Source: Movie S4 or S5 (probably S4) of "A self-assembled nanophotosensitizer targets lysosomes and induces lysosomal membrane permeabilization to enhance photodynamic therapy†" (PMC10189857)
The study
The authors make nanoparticles from two related BODIPY-based, cholesterol-linked photosensitizers, BDQ (cationic, amphiphilic) and BDS (hydrophobic). They compare how cultured cancer cells respond to each when exposed to light, as a test for photodynamic therapy.

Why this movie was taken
Movies S4 and S5 are a pair of live confocal recordings of mouse colon cancer CT26 cells, one treated with BDQ-NP and the other with BDS-NP, under light irradiation. Nothing in the frames says which treatment this is. There is a single panel: a green fluorescence signal over a grey image that looks like transmitted light. The paper speaks of a lysosome signal in these movies; the green is presumably that signal, but the dye is not named in the text available. The printed clock runs from 00:00 to 17:30, apparently minutes:seconds. Scale bar 10 µm.

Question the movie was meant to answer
Do the lysosome signal and the appearance of the cell change over time during irradiation, and if so, how?

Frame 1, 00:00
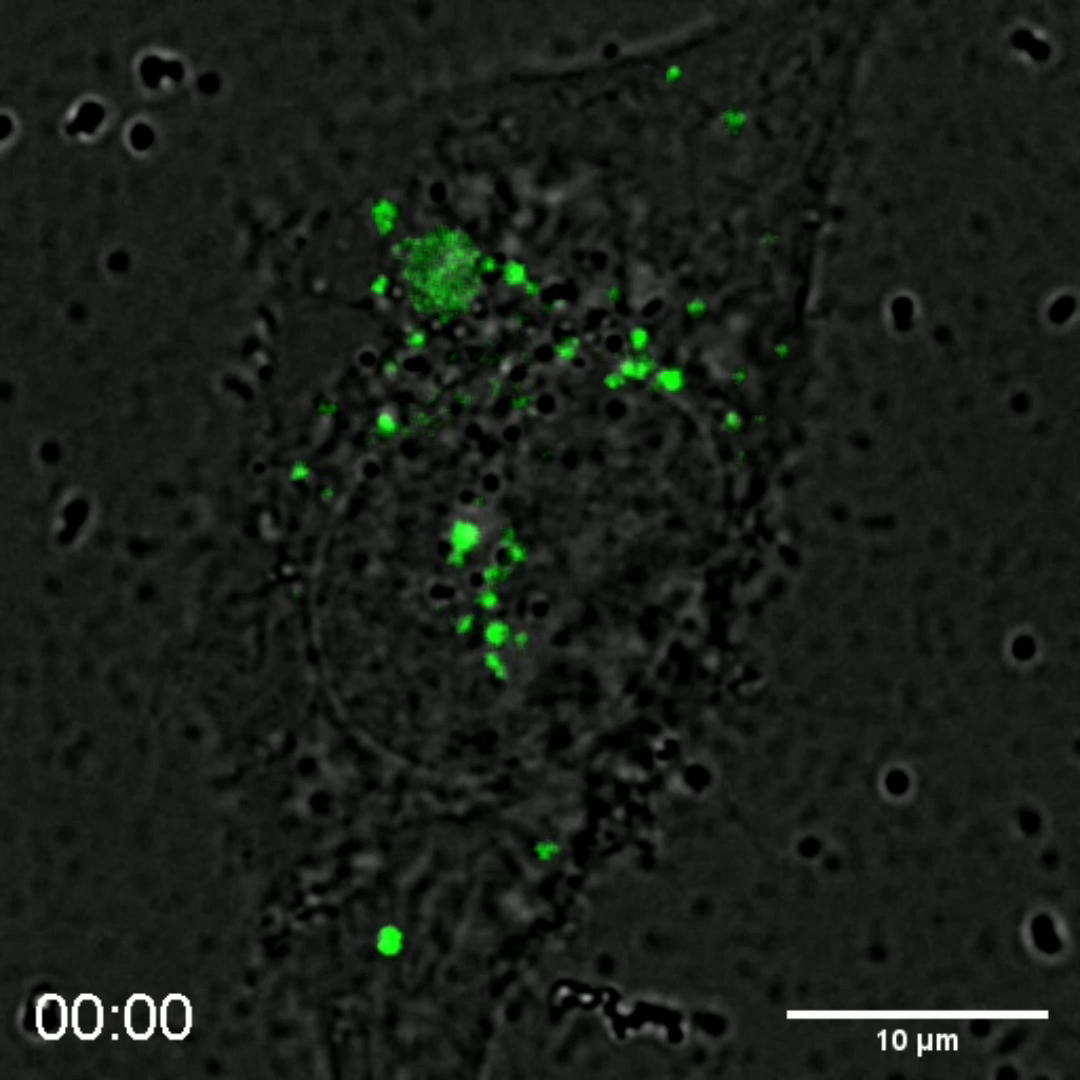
This is a single CT26 colon cancer cell, spread thin on its substrate, with its lysosomes presumably carrying the fluorescent signal. Lysosomes receive what the cell endocytoses, generally including nanoparticles; proton pumps keep their lumen acidic, and an intact membrane keeps acid and hydrolases away from the cytosol. A photosensitizer held there would, when lit, generate reactive oxygen that can oxidise the membrane lipids. The experiment asks whether that breaks lysosomes and injures the cell, or whether they hold; which nanoparticle this cell received is unknown. Small lysosomal dyes fade when lysosomes lose acidity and escape when the membrane is permeabilised [PMC7254985], so if the dye is of this kind, damage should show mainly as fading puncta, whether or not haze appears.

At the start the lysosomal compartment looks intact. The signal sits in discrete puncta of about 1 µm or less, with little diffuse haze in the cytoplasm, so the label is still confined. Many crowd beside one side of the large oval nucleus, as lysosomes commonly do near the microtubule-organising centre, and a few lie out in the periphery. A string of puncta within the nuclear outline probably lies above or below the nucleus. One dimmer, grainy body about 3 µm wide may be a swollen endolysosome or a tight cluster of small ones. The smooth nuclear rim, the spread margins and the absence of obvious blebs suggest a living cell without overt damage yet.

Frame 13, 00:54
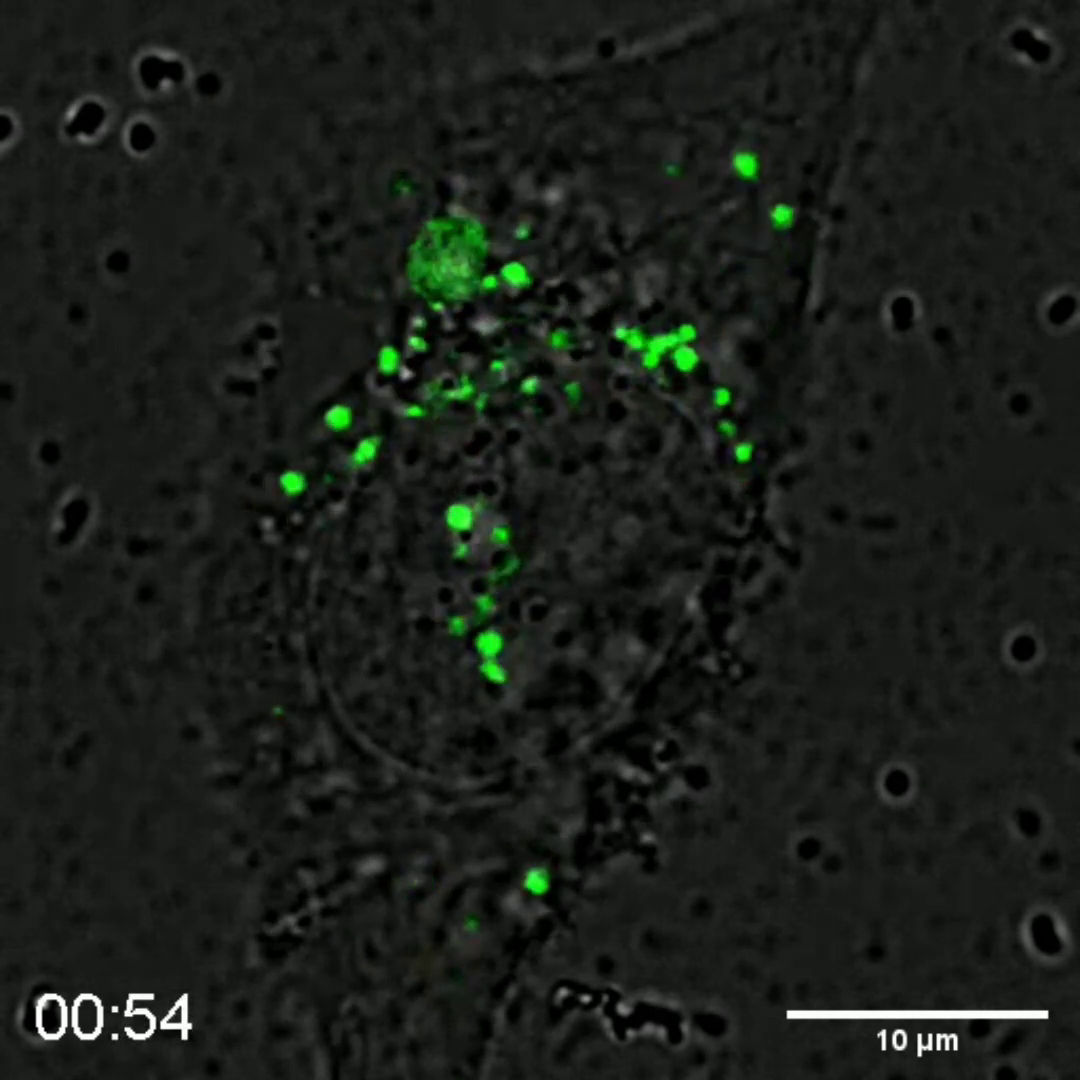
The cell is still moving its lysosomes and holding label in them: the signal stays in puncta and grows, with the total punctate signal rising by about a third in the first minute. Lysosomes shift by micrometres while those over the nucleus stay roughly in place, which suggests microtubule motors (dynein inward, kinesin outward) are working on some and others are tethered. One in the thin periphery drifts nearly 2 µm toward the cell body, and more now line the nuclear rim.

Many puncta look brighter and rounder, and the 3 µm body brightens too. This could be continued dye uptake, mild swelling or a change in dye fluorescence, but lysosomes entering the focal plane would look similar. A bright lysosome in the lower extension is lost from its place between 00:06 and 00:18; transport or defocus is as likely as rupture, and the lack of a local burst of haze does not decide it, since released dye may simply be too dilute to see.

The 3 µm body persists as one unit with a smoother, rounder edge, which favours a swollen endolysosome over a cluster. The nuclear outline and cell margins hold, without blebs, so overt injury has not begun.

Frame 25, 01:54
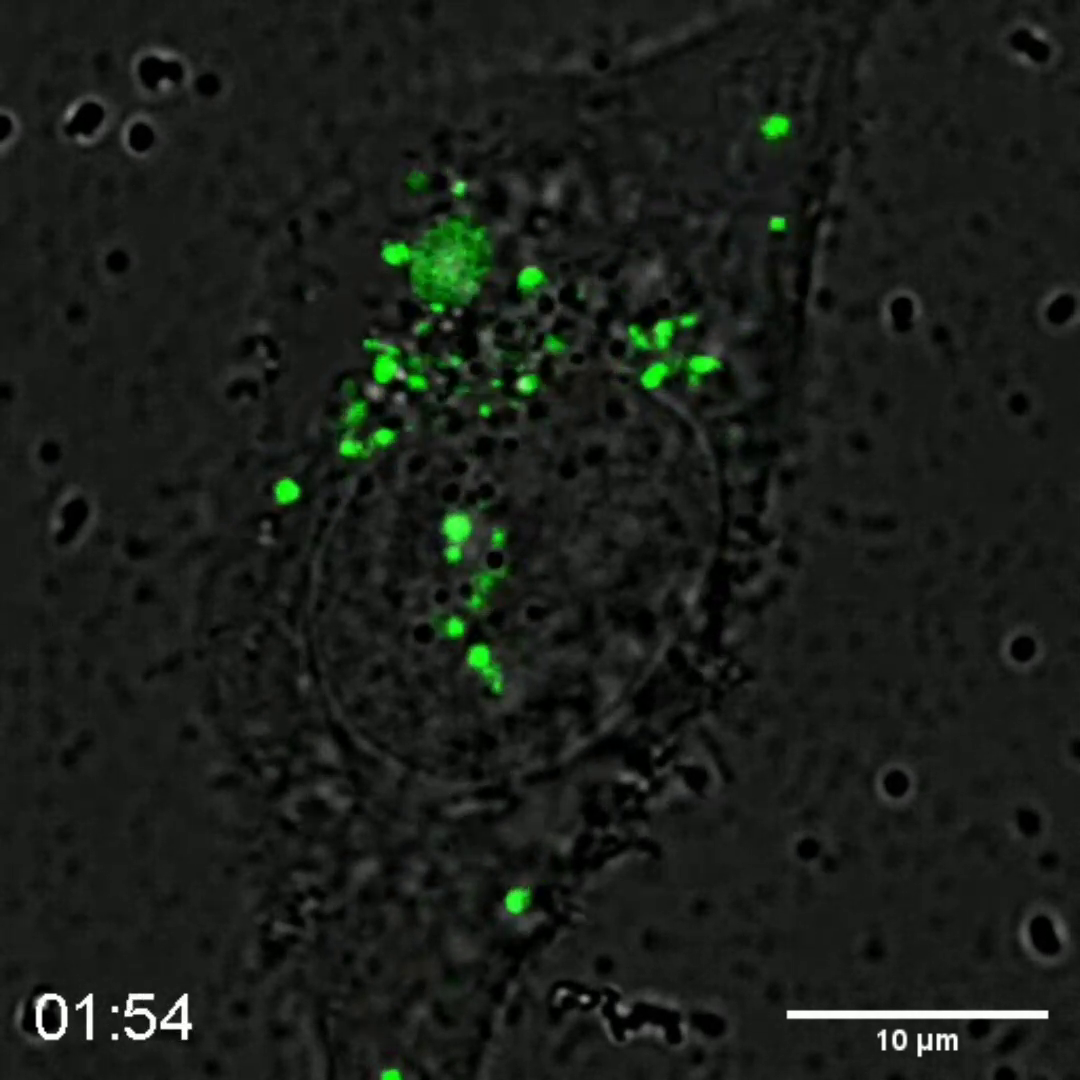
The cell is still trafficking its lysosomes, and their membranes still appear to hold a minute further into the recording: the label stays in discrete puncta and the cytoplasm between them stays dark. Movement runs both ways. One lysosome in the thin periphery travels nearly 2 µm outward, probably on kinesin, while those that lined one side of the nucleus leave that stretch of rim, some apparently joining the cluster nearby. That cluster tightens until 01:42, then loosens into separate puncta by 01:54, so its members were mostly touching rather than fused.

The 3 µm body keeps its size and grainy fill. From about 01:30 a small lysosome appears at its edge and stays; another approaches, then separates. Such contacts could be docking or brief fusion, but no content transfer is resolved, and overlap in depth is possible.

Unlabelled dark granules beside the nucleus look crisper, as does the nuclear rim; slight refocusing explains both better than new vacuoles. The cell shows no blebbing or rounding.

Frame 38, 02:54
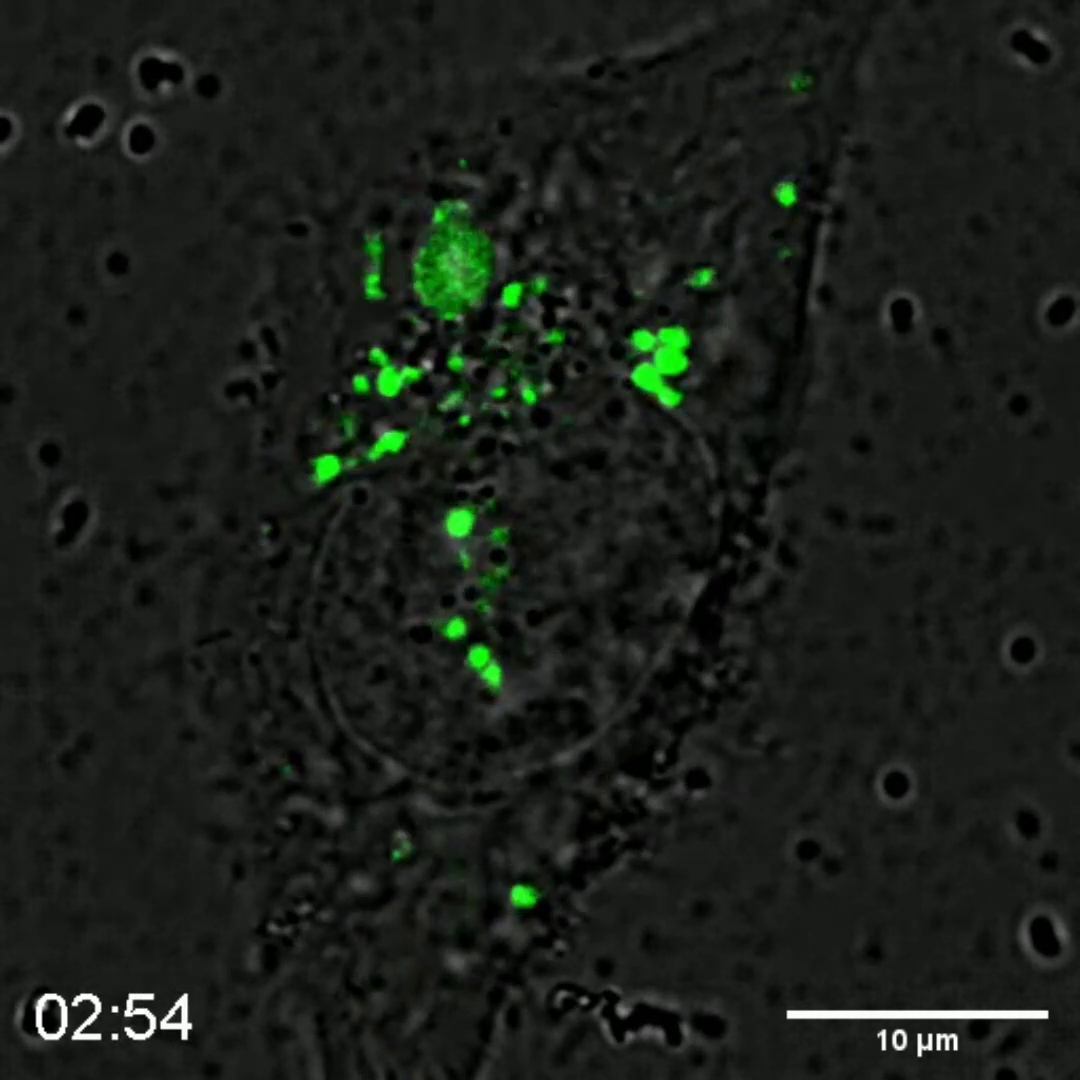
The cell is gathering lysosomes beside the nucleus while their membranes still appear to hold. At the nuclear shoulder, loose puncta line up by 02:12, curve into an arc, then pack into a bright clump about 3 µm long by 02:54. Its separate lobes suggest tethered lysosomes, though some look larger and local fusion or swelling is possible. Another lysosome beyond the opposite side of the nucleus moves nearly 2 µm inward, probably with dynein.

The large body's contacts are selective. The lysosome that had stayed at its edge becomes two puncta by 02:42, and both have come away by 02:54, so that contact was docking or brief exchange at most, not full fusion. At its other end, a punctum spreads into a cap, which could be early fusion or a membrane bud, though depth overlap remains possible.

A few puncta over the nucleus dim without local haze; defocus or bleaching explains this at least as well as leakage. The cell margins and nuclear outline hold.

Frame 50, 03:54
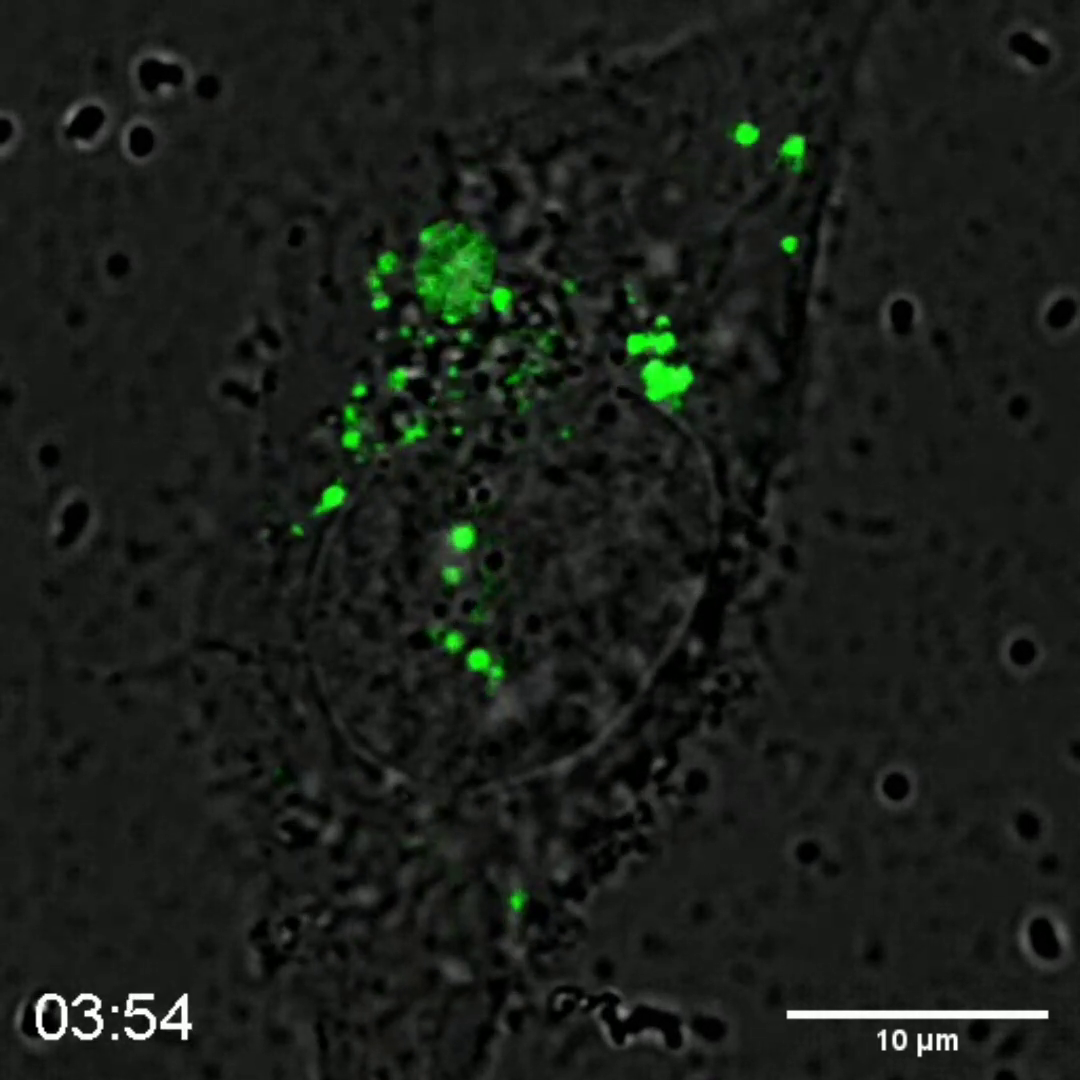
The cell is now loosening its lysosome clusters and sending some members outward, still with no sign of leakage. At the nuclear shoulder, the 3 µm clump splits by 03:24 into two groups that remain close, confirming that much of it was tethered rather than fused. The larger group then becomes a compact, lobed mass, where local fusion is possible but unresolved. On the other side, the bright perinuclear group thins out, and after 03:30 a lysosome appears to slide about 2.5 µm along the nuclear rim. In the thin periphery, one moves outward by nearly 2 µm, probably on kinesin, while two others brighten nearby, most likely by entering focus.

The large body loses its cap by 03:54 without obvious enlargement or brightening; absorption, detachment or defocus could each explain this. A lysosome beside it now touches its edge yet stays distinct.

The punctate signal slips by about a tenth, but the nuclear rim holds and lysosomes keep moving, so transport and barrier function appear to persist under the light dose so far.

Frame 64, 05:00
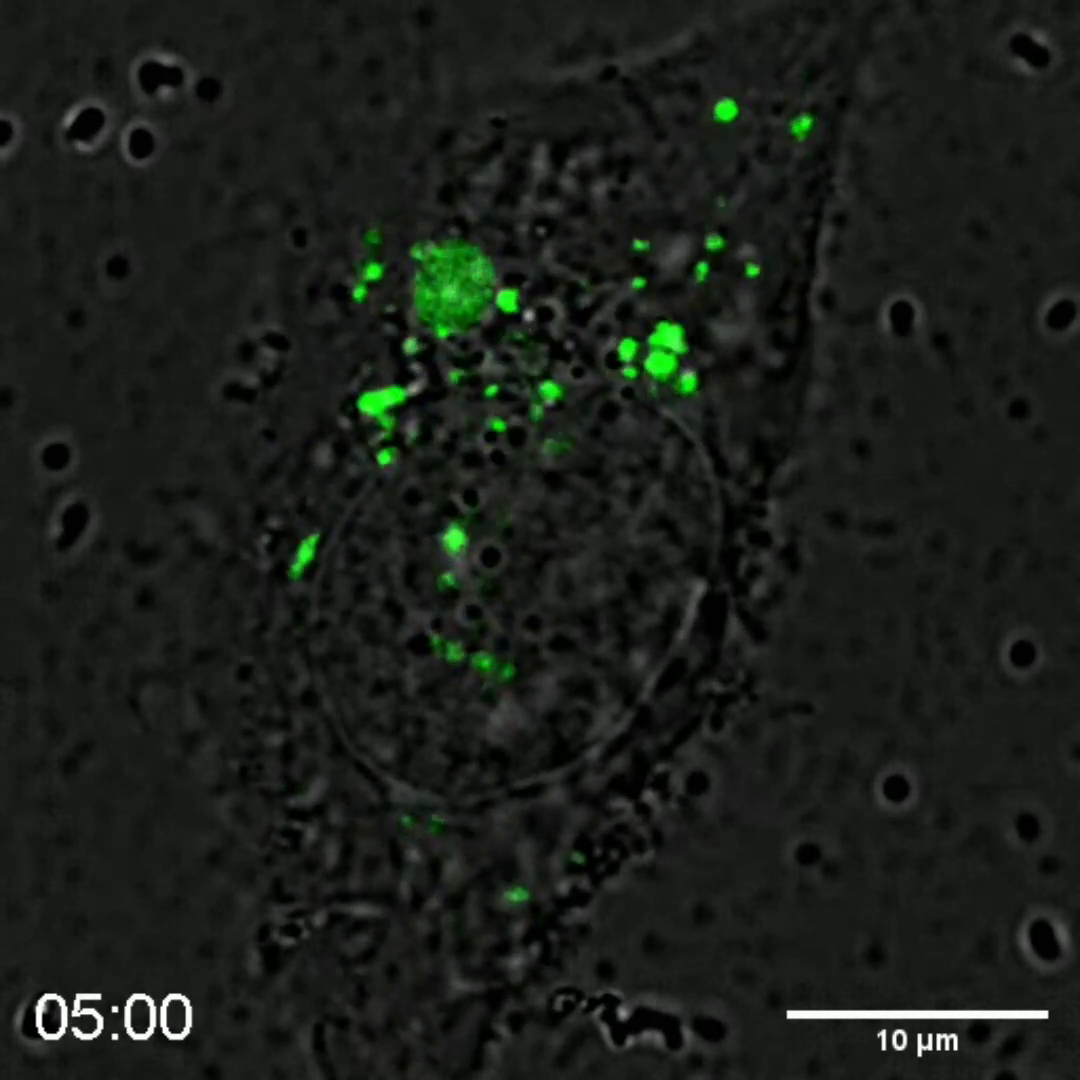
The cell keeps redistributing its lysosomes, and their membranes still appear to hold: the label remains punctate and no broad cytosolic haze builds up. At the nuclear shoulder, the compact mass opens by 04:18 into several rounded units, with individual lysosomes pulling to either side. Its members were therefore mostly tethered, which weakens the earlier suggestion of fusion there. Across the perinuclear region, scattered puncta gather into a bright, elongated cluster instead.

Beside the nucleus, a lysosome runs about 2.5 µm along the rim by 04:24, then moves back and forth, perhaps as opposing motors compete. Small puncta appear between the shoulder and the periphery, by dispersal or by entering focus.

The large body looks rounder, and the lysosome at its side stays attached but distinct, suggesting stable docking rather than full fusion. Puncta over the nucleus dim without local haze; defocus is likely, since unlabelled granules change contrast too. No blebbing appears.

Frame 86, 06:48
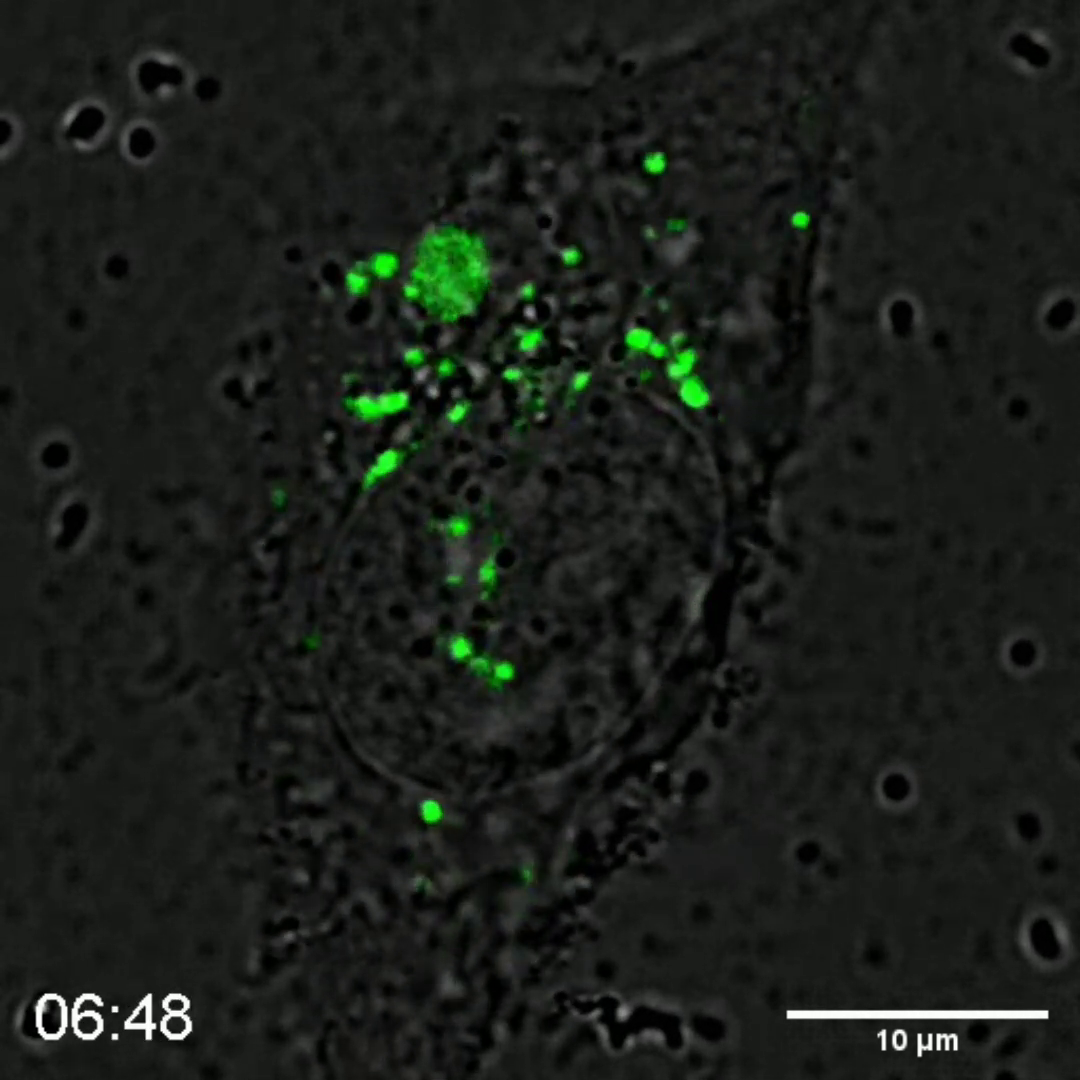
The cell keeps moving and regrouping its lysosomes, and the barrier still seems to hold: the label remains punctate and slowly brightens nearly seven minutes in. The shoulder cluster draws out between 05:18 and 06:12 into a chain along the nuclear rim, then loosens into beads. That shape suggests tethered lysosomes lining up on a shared track or membrane contact, though no microtubules are labelled.

A small lysosome first seen beyond the shoulder at 05:24 runs about 4 µm along the nuclear rim by 05:42, almost 3 µm of it in the first 6 seconds, then parks at the rim until after 06:24. A start near 0.45 µm/s followed by a halt suits a microtubule motor that then detaches or meets an obstacle. After 06:12 a peripheral lysosome also runs about 2 µm outward in 36 seconds, consistent with kinesin, so motors probably still have ATP. Another appears to travel about 4 µm along the opposite rim toward the perinuclear group.

The large body draws a crowd of lysosomes to its outer side by 05:18, but they separate again; it keeps its size and brightens only about a tenth, continuing a gradual rise. The lysosome docked on its opposite side persists until 06:24 and is gone from that spot by 06:48, so the docking I called stable was only prolonged. Detachment or defocus is more likely than full fusion. The nuclear outline persists and no blebs form.

